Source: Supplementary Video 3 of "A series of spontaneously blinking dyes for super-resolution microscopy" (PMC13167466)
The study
The authors make a series of far-red dyes that switch by themselves between non-fluorescent and fluorescent forms, and test them in single-molecule localization microscopy (SMLM) and related super-resolution methods, in cells and in vitro.

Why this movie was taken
It compares two dyes in biomolecular condensates formed in a flow chamber from purified FUS protein; no cells are present. Unlabelled wild-type FUS is doped with a small fraction of FUS A2C carrying a dye: HM-SiR-maleimide (panel a, left) or JF635b-maleimide (panel b, right). The published caption gives a 0.03% mole fraction; the text in the frames says 0.3%. The greyscale signal is red fluorescence from dye molecules in their fluorescent form; unlabelled FUS is not seen. The clips come from the start of an imaging session. The related density-map experiment used 647 nm excitation and 30 ms per frame; whether this applies here is not stated. No clock or scale bar is shown, and playback speed is not stated.

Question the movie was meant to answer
How does the fluorescence from each dye appear and change over time in the condensates, and can individual molecules be distinguished?

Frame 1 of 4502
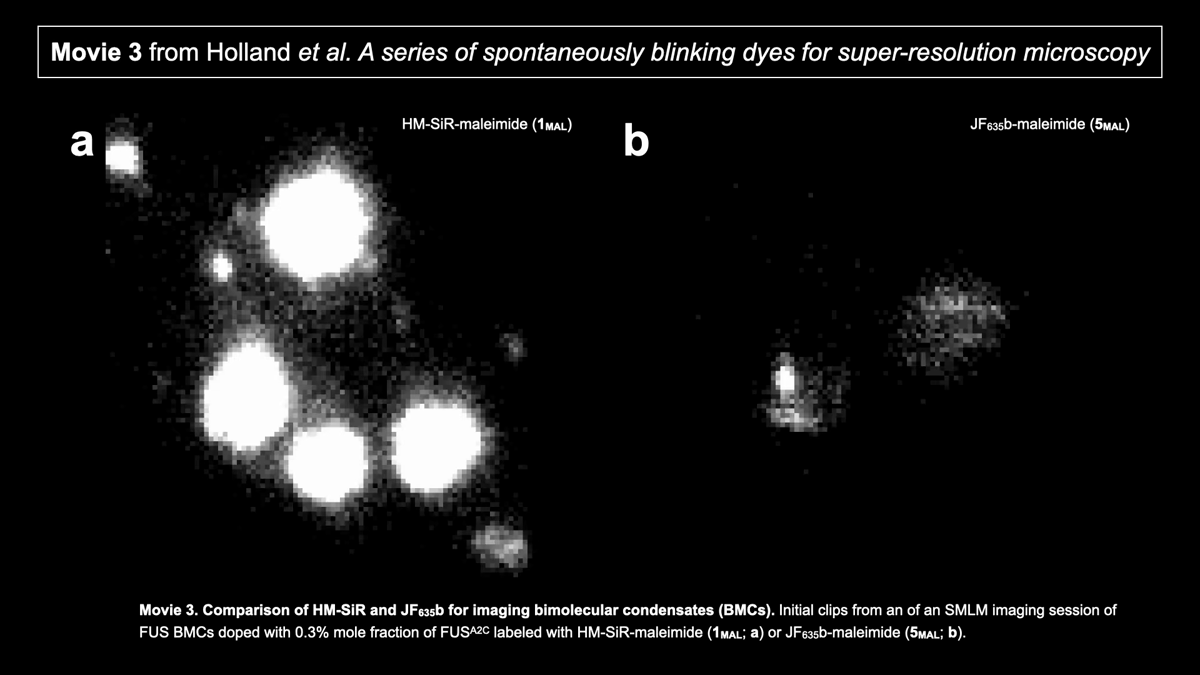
These condensates are droplets of purified FUS, an RNA-binding protein that demixes from solution partly because tyrosines in its disordered low-complexity domain contact arginines in its C-terminal region (PMC5927716). The dense phase typically keeps exchanging molecules internally and with the dilute phase around it. Here only the sparse FUS A2C molecules report, through a dye on the introduced cysteine. Dyes of this class switch thermally between a closed, dark ring form and an open, fluorescent form, so the share of open molecules sets how many emit at once. The experiment asks whether that share is low enough, inside a dense protein phase, to see FUS molecules one at a time.

At the start, the HM-SiR condensates hold so many emitting molecules that four large, rounded droplets saturate the display, hiding any individuals; most smaller bodies are dimmer. The haze between droplets could be dilute-phase FUS or out-of-focus light. The JF635b condensates show weak, grainy signal over two patches. In the smaller one, an elongated bright spot sits beside a second bright site along the lower edge, so several dyes are probably open there already, and neither site is a secure single molecule. JF635b is probably mostly closed here, but differences in droplet size, labelling or display scaling could contribute.

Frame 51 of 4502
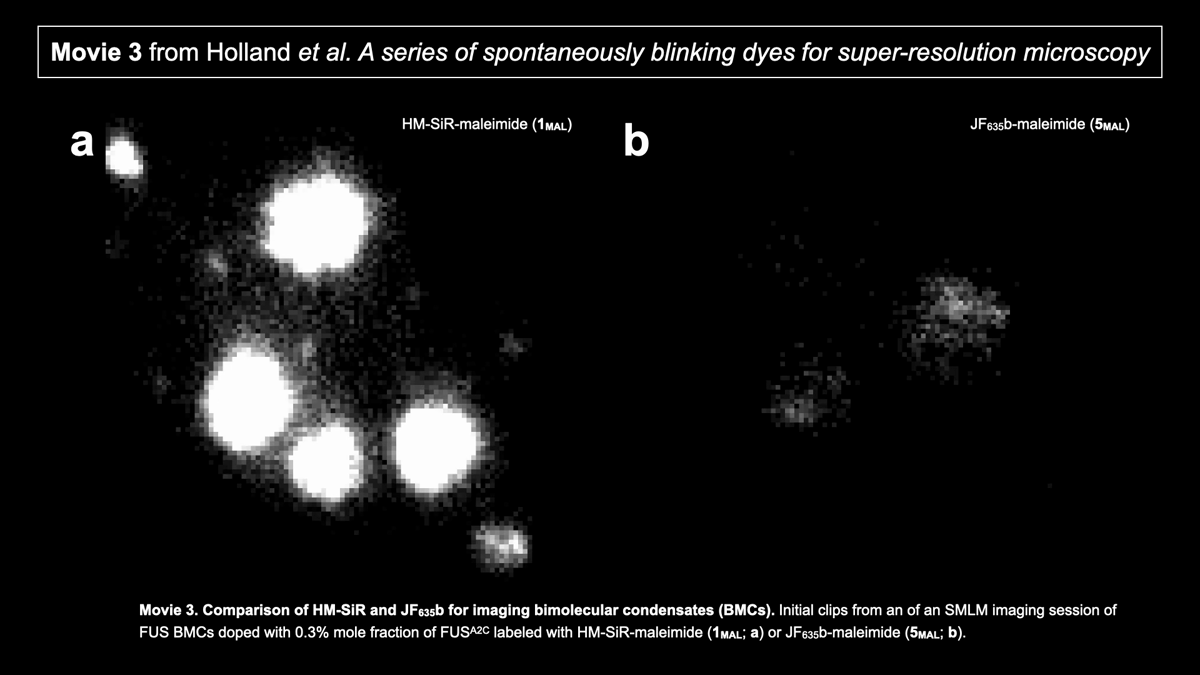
The dyes on individual FUS molecules, or small groups of them, are now visibly turning over between emitting and dark states. In the smaller JF635b condensate, a second site lights up beside the original bright spot, which then goes dark; the second fades next, while the lower-edge site brightens last and is almost gone by the end. The dim signal of the condensate remains. One after another is what a few dyes opening in turn would give, though ring closure, bleaching or movement out of focus could each end such a signal. Each site holds its place while visible, so those FUS molecules are probably slowed by the dense phase or held at the chamber surface.

HM-SiR also blinks: a small isolated body beside the top droplet dims, brightens again at the same site, then fades, and a spot flashes briefly at that droplet's edge. Recovery at one site argues against simple bleaching. Inside the large droplets, overlapping emitters still hide individuals. Their saturated area contracts by about an eighth, probably because fewer dyes emit rather than because the droplets shrink.

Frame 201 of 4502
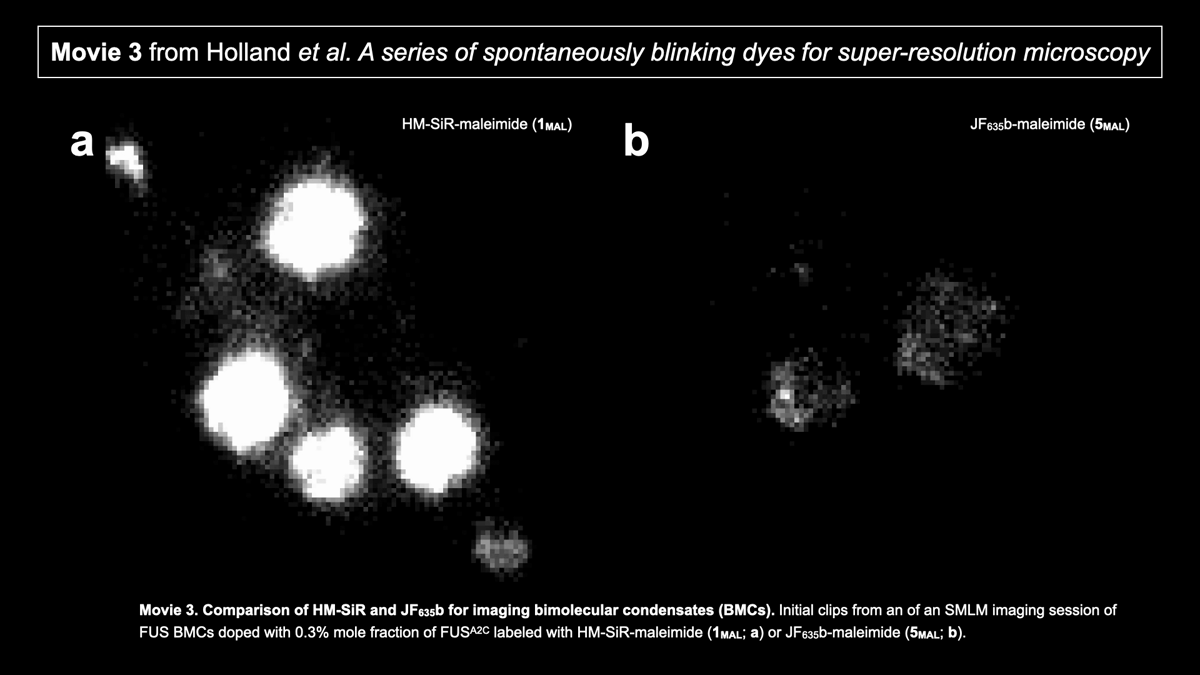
The JF635b-labelled FUS molecules keep taking turns: each condensate holds its place while its brightest site changes. In the larger one, emission concentrates in the lower part, later near the top, then spreads out again with more signal low on one side. The smaller one, nearly dark at first, gains a bright site that strengthens, and ends with a compact spot close by. Different dyes opening probably explains this better than whole-droplet movement, although FUS diffusing between sites remains possible. The grainy signal between spots could come from brief or moving emitters, or from out-of-focus ones.

Most of the HM-SiR signal in the large droplets remains too dense to separate. A few interior points now drop below saturation, and the small outlying body below them loses its bright spots, becoming dimmer and more even. Fewer dyes are probably emitting, through bleaching or a shift towards closed forms. The large droplets show no obvious fusion or dissolution.

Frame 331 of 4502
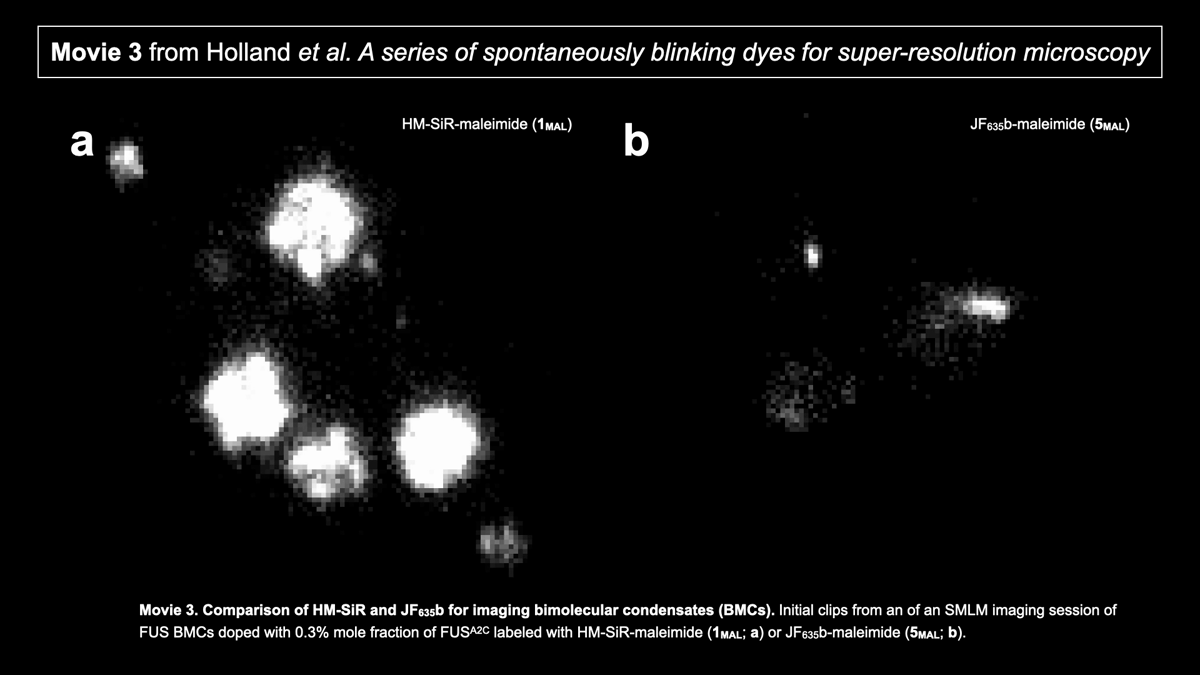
The HM-SiR droplets are thinning out as light sources: fewer dyes emit at once, so the uneven arrangement of those still open begins to show. The smallest of the four large droplets now has dark gaps between bright patches, and the top droplet has a mottled interior with a persistent bright point at its lower edge. Their lobed outlines probably trace where dyes are emitting rather than deformation of the FUS droplets. Between droplets, two small sites brighten, fade and brighten again in place, so reversible switching continues, probably alongside some bleaching; FUS adsorbed to the chamber surface could explain their fixed positions.

The JF635b condensates flare and go quiet. The smaller one brightens at two sites, then both become nearly dark before a strong, elongated signal appears at the larger one's edge. It stays in one place across at least eight frames, so it is more likely neighbouring emitters or one held dye out of focus than FUS streaking during an exposure. A compact spot also lights up outside both, where faint signal was seen before, possibly surface-bound FUS or a small separate FUS body.

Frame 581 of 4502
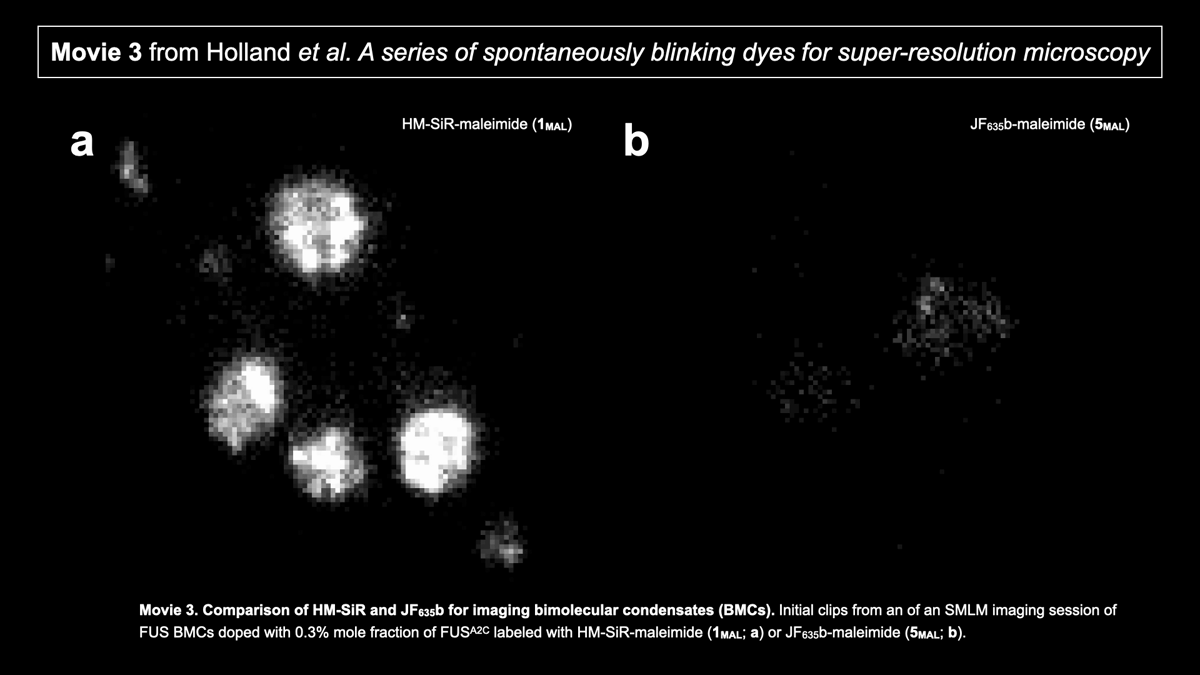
The HM-SiR-labelled FUS population is losing simultaneous emitters, but unevenly. The lower-left droplet opens a dark band that soon refills, then dims across most of its body while one upper side stays bright. Refilling means the gap was not a hole in the FUS phase: closed dyes reopened there, or emitting FUS moved in. The top droplet loses the bright point at its lower edge and ends rounder, supporting the view that its lobe marked emitters rather than deformation; its upper part then dims. Even the right-hand droplet, the most saturated, ends mottled. Bleaching probably drives the overall decline, with switching superimposed, yet individuals remain unresolved.

The JF635b condensates now give their cleanest single-FUS candidates so far. An intense compact spot lights up on the larger one's lower side, then two do so together in the smaller one, and later one more there and one at the outlying site. Between these flashes the smaller condensate's background falls well below its early level and stays there, so its pool of open dyes is probably shrinking. The larger one keeps a weak, fluctuating glow throughout, from out-of-focus dyes or FUS moving during exposure.

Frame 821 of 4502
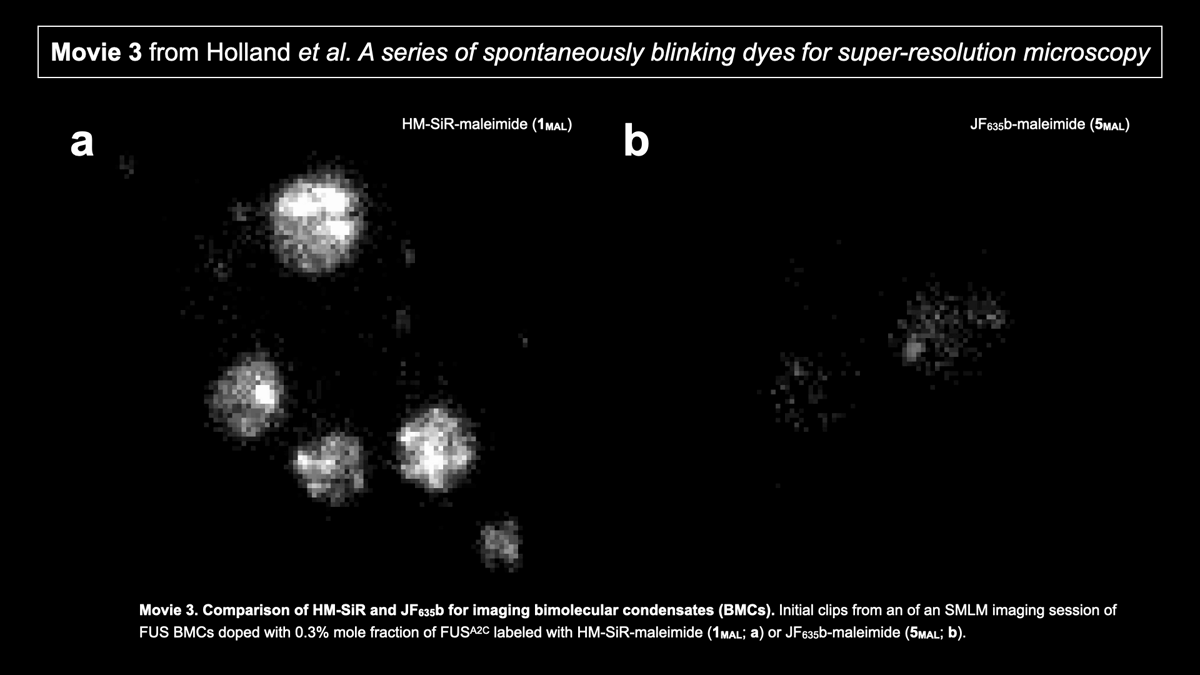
The HM-SiR-labelled droplets now fall far enough in emission for clusters of open dyes to stand out from the dimmer FUS body. The lower-left droplet keeps one flank bright while its pattern elsewhere changes, and by the end that flank has shrunk to a compact spot. Such lasting asymmetry suggests local FUS mixes slowly or is held at an interface, though dyes reopening there could also maintain it; the spot may still contain several molecules. The top droplet's lower edge brightens again before fading, so its earlier darkening was not simply permanent bleaching of that region. The smallest and right-hand droplets dim most clearly late on, while nearby sites between droplets flash and fade, consistent with bleaching superimposed on switching.

The JF635b condensates have declined as well: the smaller one has lost most of its early background, and the larger one about half. Against that lower background, an intense spot lights up once on the larger condensate's upper flank, an elongated one follows in the smaller, and emission then shifts within the larger, ending on its lower flank. These sparse signals are better candidates for individual FUS molecules.

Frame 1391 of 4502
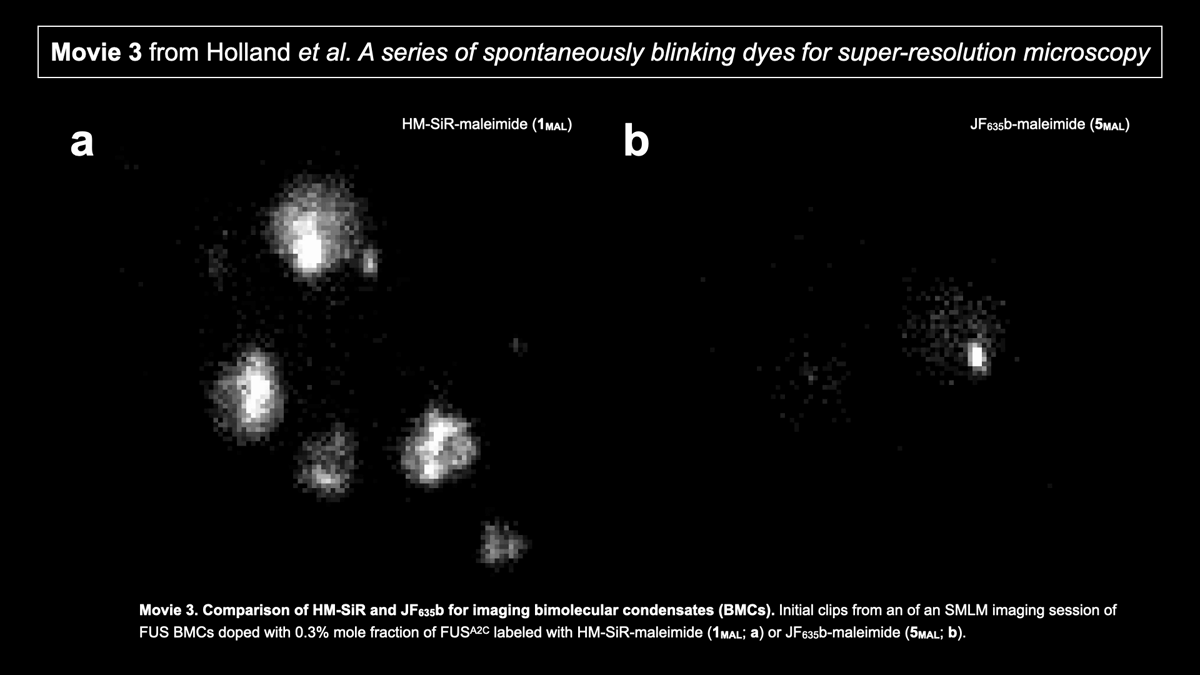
The HM-SiR-labelled FUS now behaves less like a steadily bleaching population and more like one fluctuating between open and closed dyes, because total emission falls only slightly over the later part of this stretch. The lower-left droplet loses its bright flank and becomes dim and fairly even, then regains a strong elongated patch. The loss of that flank weakens my earlier suggestion that it reflected slow FUS mixing. In the top droplet, emission shifts from the upper to the lower part, while a small site just outside its edge flashes, darkens and flashes again, as expected for reversible switching of a held dye or small cluster. The smallest droplet dims midway and stays weak, through bleaching or closure. Bright patches outlast tens of frames and are still too broad to assign to single molecules.

JF635b flashes are shorter. Intense spots appear at different edges of the larger condensate and twice at the outlying site, and the smaller condensate, faint in between, flashes several times at changing places. One compact spot ends the stretch on the larger one's lower flank. Contrast with dim surroundings makes these strong single-FUS candidates, though two overlapping dyes cannot be excluded.

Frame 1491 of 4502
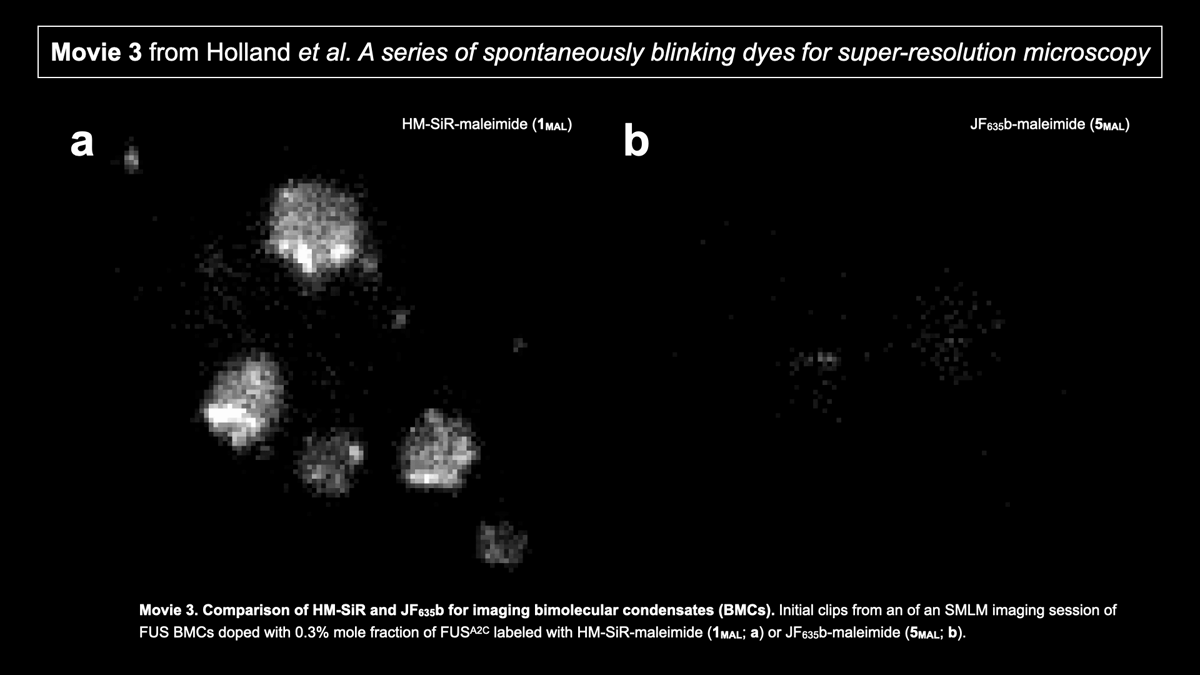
The HM-SiR-labelled FUS keeps a reserve of dyes that can become visible again. The smallest droplet, weak for a long stretch, brightens midway, first along its base and then across its body, before fading to leave a compact spot at one edge, so its dimness was not all bleaching. The lower-left droplet loses its elongated patch, stays dim and even for several frames, then lights up on its lower flank. Dyes reopening at new sites, or emitting FUS moving into focus, could explain both. The top droplet brightens broadly, then keeps strong emission mainly along its lower edge. A distant site switches on and persists at varying strength, probably from held FUS or a small cluster.

In the larger JF635b condensate, the intense spot disappears early, leaving faint, fluctuating haze. The smaller condensate then glows, goes quiet and gives one intense, round spot, and the larger answers with a compact one on its lower flank. Neither is present eight frames later, as one dye closing would give, though bleaching or escape from focus remains possible. Both condensates end faint.

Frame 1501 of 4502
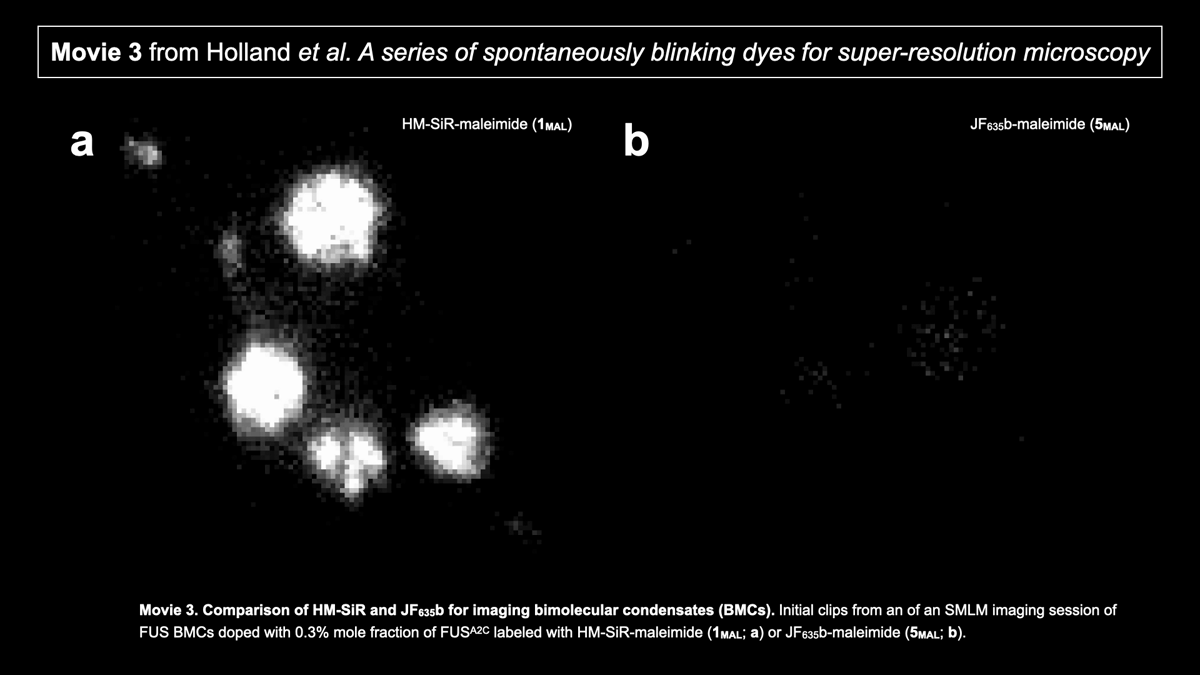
The sudden saturation of the HM-SiR droplets is probably a cut to another clip of the same field, not closed dyes reopening or FUS recovering within view. Total emission of the four large droplets about doubles within a few frames, and they jump sideways together in their original arrangement. Independent thermal ring opening would not displace separate droplets as one. A replay of the opening is unlikely: the smallest droplet is already patchy, and the small body beyond the right-hand droplet, clearly lit just before, is nearly gone while everything else brightens. That loss also rules out a simple change of display scaling. Its dyes were probably bleached during an unshown interval, or it left the focal plane. The other droplets may have recovered in the dark through dyes leaving long dark states or unbleached FUS exchanging in.

Before the jump, HM-SiR switching continues: emission in the top droplet moves from its lower edge to two interior patches, and the lower-left droplet's broad patch gives way to three compact spots, perhaps few molecules each.

JF635b's local signal in the smaller condensate fades, leaving only sparse haze with no matching jump.

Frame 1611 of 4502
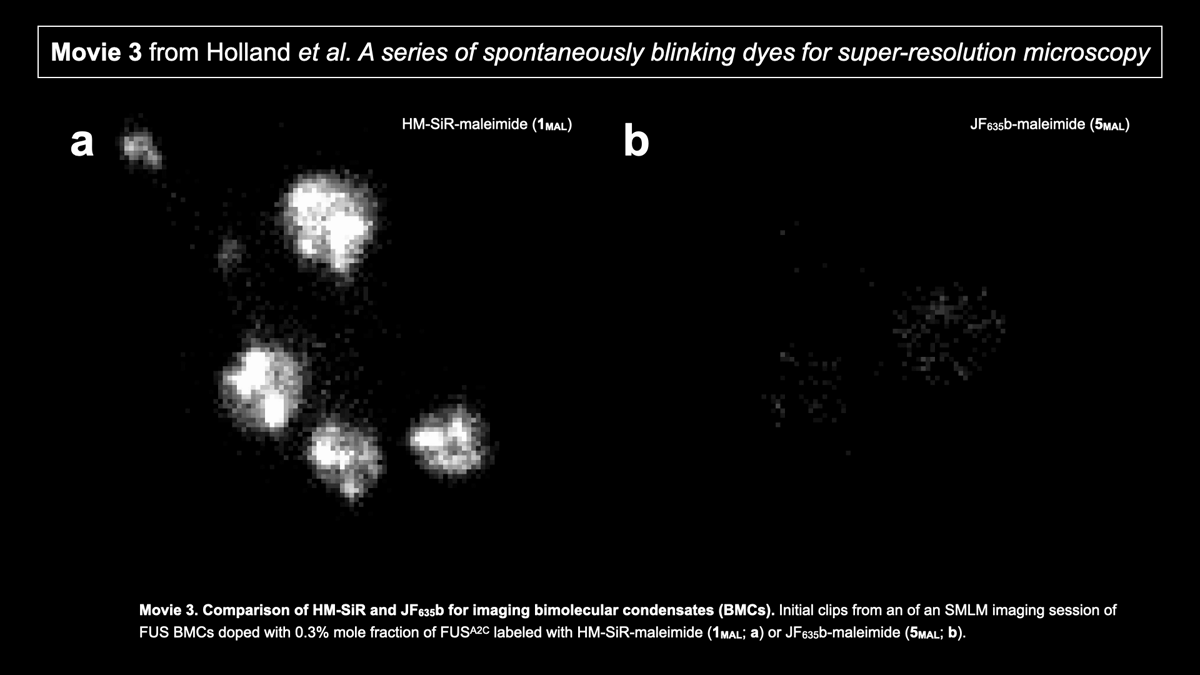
The HM-SiR-labelled FUS loses simultaneous emitters again after the cut, by roughly a quarter over this stretch. The top and lower-left droplets stay largely saturated at first, then become mottled. By the end, the lower-left droplet has two bright patches over a dim body, and the smallest and right-hand droplets, patchy from the start of this clip, stay dim and uneven. The opening of the movie was so saturated that its early loss was partly hidden, so the two decay rates cannot be compared fairly. If this is a later clip, dyes may have recovered during a dark pause, or unbleached FUS may have exchanged in from the dilute phase. The renewed decline probably combines bleaching with a shift towards dark forms. The small body that vanished at the cut stays almost dark.

In JF635b, faint haze in the larger condensate gives way to two neighbouring spots, a low spot, then two bright sites, while the smaller condensate shows a compact spot. All are gone by the end. Such brief, separated signals remain strong single-FUS candidates, whereas HM-SiR patches still contain overlapping emitters.

